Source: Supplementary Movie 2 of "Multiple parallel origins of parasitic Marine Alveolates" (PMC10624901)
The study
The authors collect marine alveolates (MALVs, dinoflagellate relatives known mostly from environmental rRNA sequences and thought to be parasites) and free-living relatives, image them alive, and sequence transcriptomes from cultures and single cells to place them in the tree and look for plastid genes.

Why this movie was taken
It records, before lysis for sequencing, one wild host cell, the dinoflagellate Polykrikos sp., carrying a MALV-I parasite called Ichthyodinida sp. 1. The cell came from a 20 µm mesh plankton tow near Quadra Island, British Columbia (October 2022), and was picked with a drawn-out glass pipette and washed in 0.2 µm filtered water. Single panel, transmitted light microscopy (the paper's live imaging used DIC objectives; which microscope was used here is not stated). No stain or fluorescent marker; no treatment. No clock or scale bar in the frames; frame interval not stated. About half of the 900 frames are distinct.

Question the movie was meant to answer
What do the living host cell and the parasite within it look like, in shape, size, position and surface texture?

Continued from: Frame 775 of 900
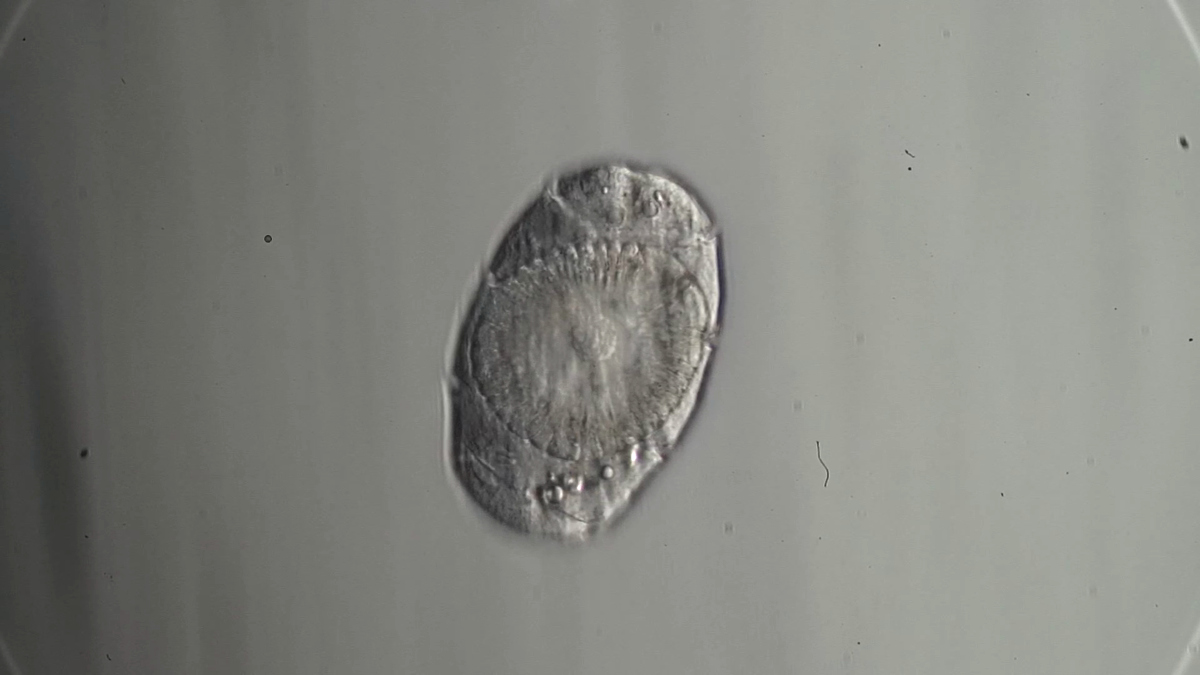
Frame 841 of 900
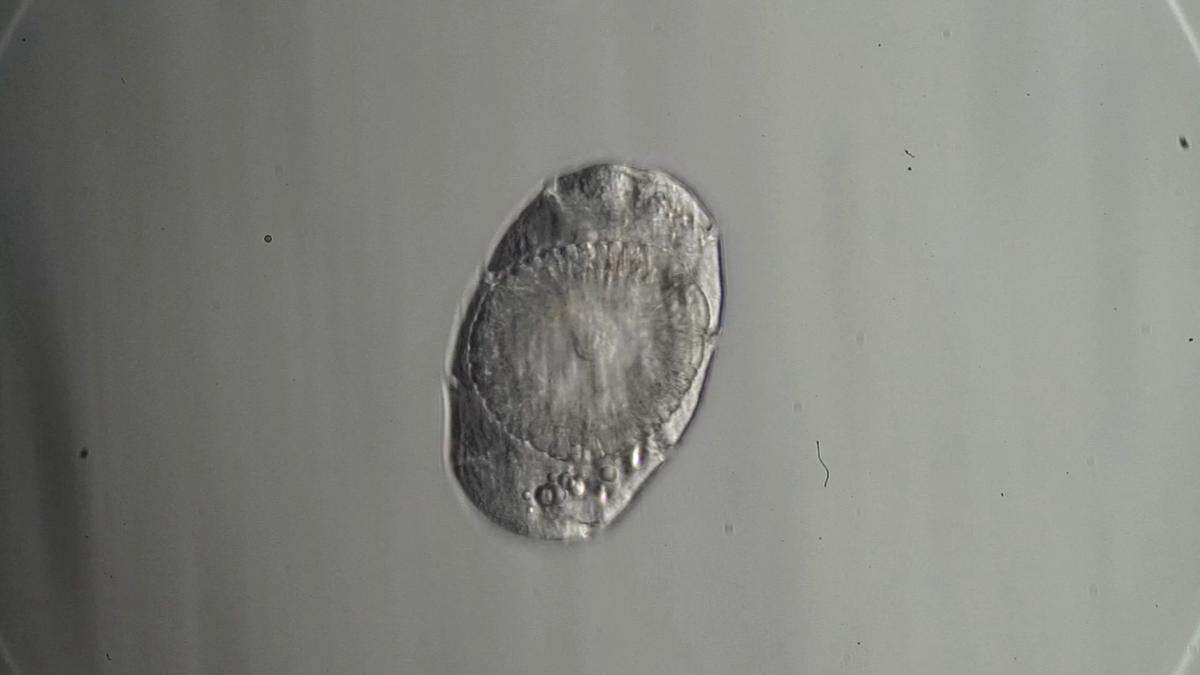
The trophont's lobed margin and its grainy central body are sharpest at different depths. Focus first moves on to the level of the opening view, where the central body is at its clearest and the margin facing the droplet-rich cap looks ragged. It then turns back, and the central body fades in place while the club-shaped lobes close into a crisp ring, including along that ragged edge. If the fuller ring marks the trophont's widest level, the central body, probably its nucleus, may sit a little toward one face. It remains single, with no partitioning.

The elongated loop on the flank loses its inner edge while an outer curve continues near the lobes. The loop may therefore be a shallow vacuole or fold lying against the parasite's boundary, and its owner is still unclear.

In the Polykrikos, the two round bodies are clearest at the turning level, then blur as finer granules sharpen in the same cap, and the opposite droplets regain dark rims without moving. Host stores are thus layered around the parasite, with no visible consumption, and the host's surface stays intact.

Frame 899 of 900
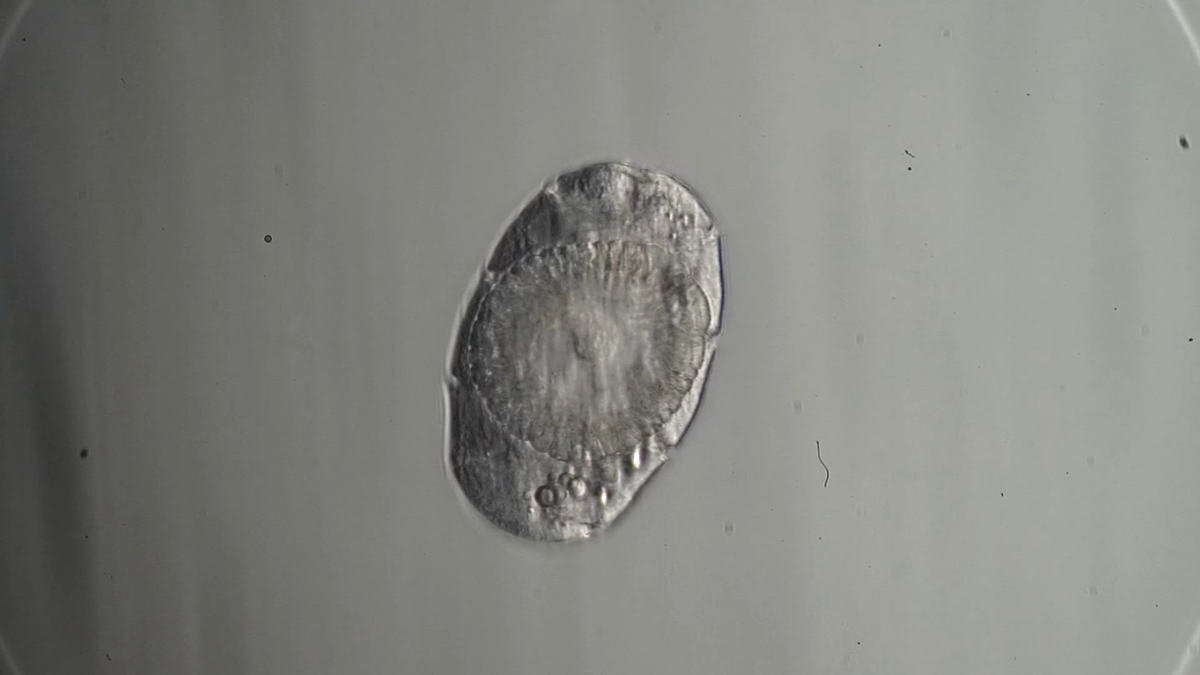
The infected pair ends the movie as it began: one undivided trophont inside a Polykrikos whose surface is still intact. A slow, slight focal drift sharpens the host's rim and its paired flank notches while the trophont's lobes soften, mostly against the droplet-rich cap, and neither outline shifts. Views of the same depth taken early and late in the movie overlie each other to within about 0.2% of the host's length, so neither cell has travelled or measurably grown. The central body's grainy face fades further, leaving mainly the dark slit along its edge, again fitting one structure, probably a nucleus, cut at different depths.

On the notched flank, the smooth curved line bulges outward toward the host rim and has a small refractile body just inside it. It may be a local pocket at the parasite's boundary or a separate vacuole; its owner stays unresolved.

Host droplets in both caps sharpen without moving, so stores remain beside the parasite. With no visible swimming, streaming, division or spore formation, the movie supports a large, folded trophont, but its feeding and growth remain inferences from shape.

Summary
The infection places one parasite cell inside another. A Polykrikos, normally a swimming predator, holds a large Ichthyodinida body, probably the feeding trophont, in its middle, with host cytoplasm left as two end caps and a thin layer around the trophont. Related parasites grow as trophonts before forming dinospores (PMC13350157); growth, feeding and division are not seen here.

The system stays essentially static. From frame 1 to 899 the host outline, flank notches and trophont position hold: views of the same depth from early and late in the movie agree to within about 0.2% of the host's length, and the live images show no swimming or streaming. What changes is the depth in focus. The movie opens at a level where the grainy central body is sharpest, leaves it abruptly near frame 47, and comes back to it near 145 and 813. Between these returns, around frames 281–467, focus passes through droplets and a granule cluster near one face, reaching its far end near 385–405, then retraces to mid-depth by 511–581. The lobed margin is crisp near 113, 165, 695 and 841. The host surface stays intact and the trophont undivided. Real time is unknown, so slow growth or uptake would be missed. A Warnowia carrying a related Ichthyodinida swims vigorously in another movie of this study, so infection need not stop a host; why this Polykrikos is still cannot be told.

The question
Partly answered. The host is an unevenly oval cell about 1.5 times as long as wide, with an intact, notched surface, faint wavy lines (frame 237) and refractile inclusions in both caps at several depths. The parasite is a single rounded to oval body in the host's middle, spanning over half its length and nearly its full width. Its margin is scalloped, with club-shaped lobes and striations converging on a grainy central body about a fifth as wide as the trophont (frames 1, 113, 145, 581, 775, 813, 841). Shape, position and relative size are clear. Absolute size is not, without a scale bar. Texture is seen only in optical section, so ridges and finger-like lobes cannot be separated, nor can the parasite's covering be separated from a host vacuole membrane. No host nucleus could be identified.

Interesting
1. The trophont's margin is folded into radial, club-tipped lobes (frames 113, 841). They could enlarge the uptake surface, or prepare the cell for later division into spores. Ichthyodinida sp. 3, in another movie of this study, also carries radiating ridges or grooves, so folding may be shared in the group, though whether they are the same structure is a guess. I am confident of the architecture, but not of its function. Volume electron microscopy, tracer uptake and longer time-lapse of infected cells would separate these.

2. The host keeps droplets and an intact surface beside a huge parasite (frames 237, 511, 899). The parasite may spare its host until late, or those stores may be inaccessible to it. Retention is clear; the droplets' lipid identity and host viability are guesses. Lipid and viability dyes, followed over hours, would test this.

3. The trophont has one small, grainy central body with a dark slit along its edge (frames 1, 145, 775, 813). If it is a nucleus, growth to this size may precede nuclear division, unlike Amoebophrya, whose trophonts become multinucleate as they grow (PMC10464665). I am moderately sure it is one structure and less sure it is a nucleus. DNA staining with parasite-specific rRNA probes, across trophont sizes, would test it.

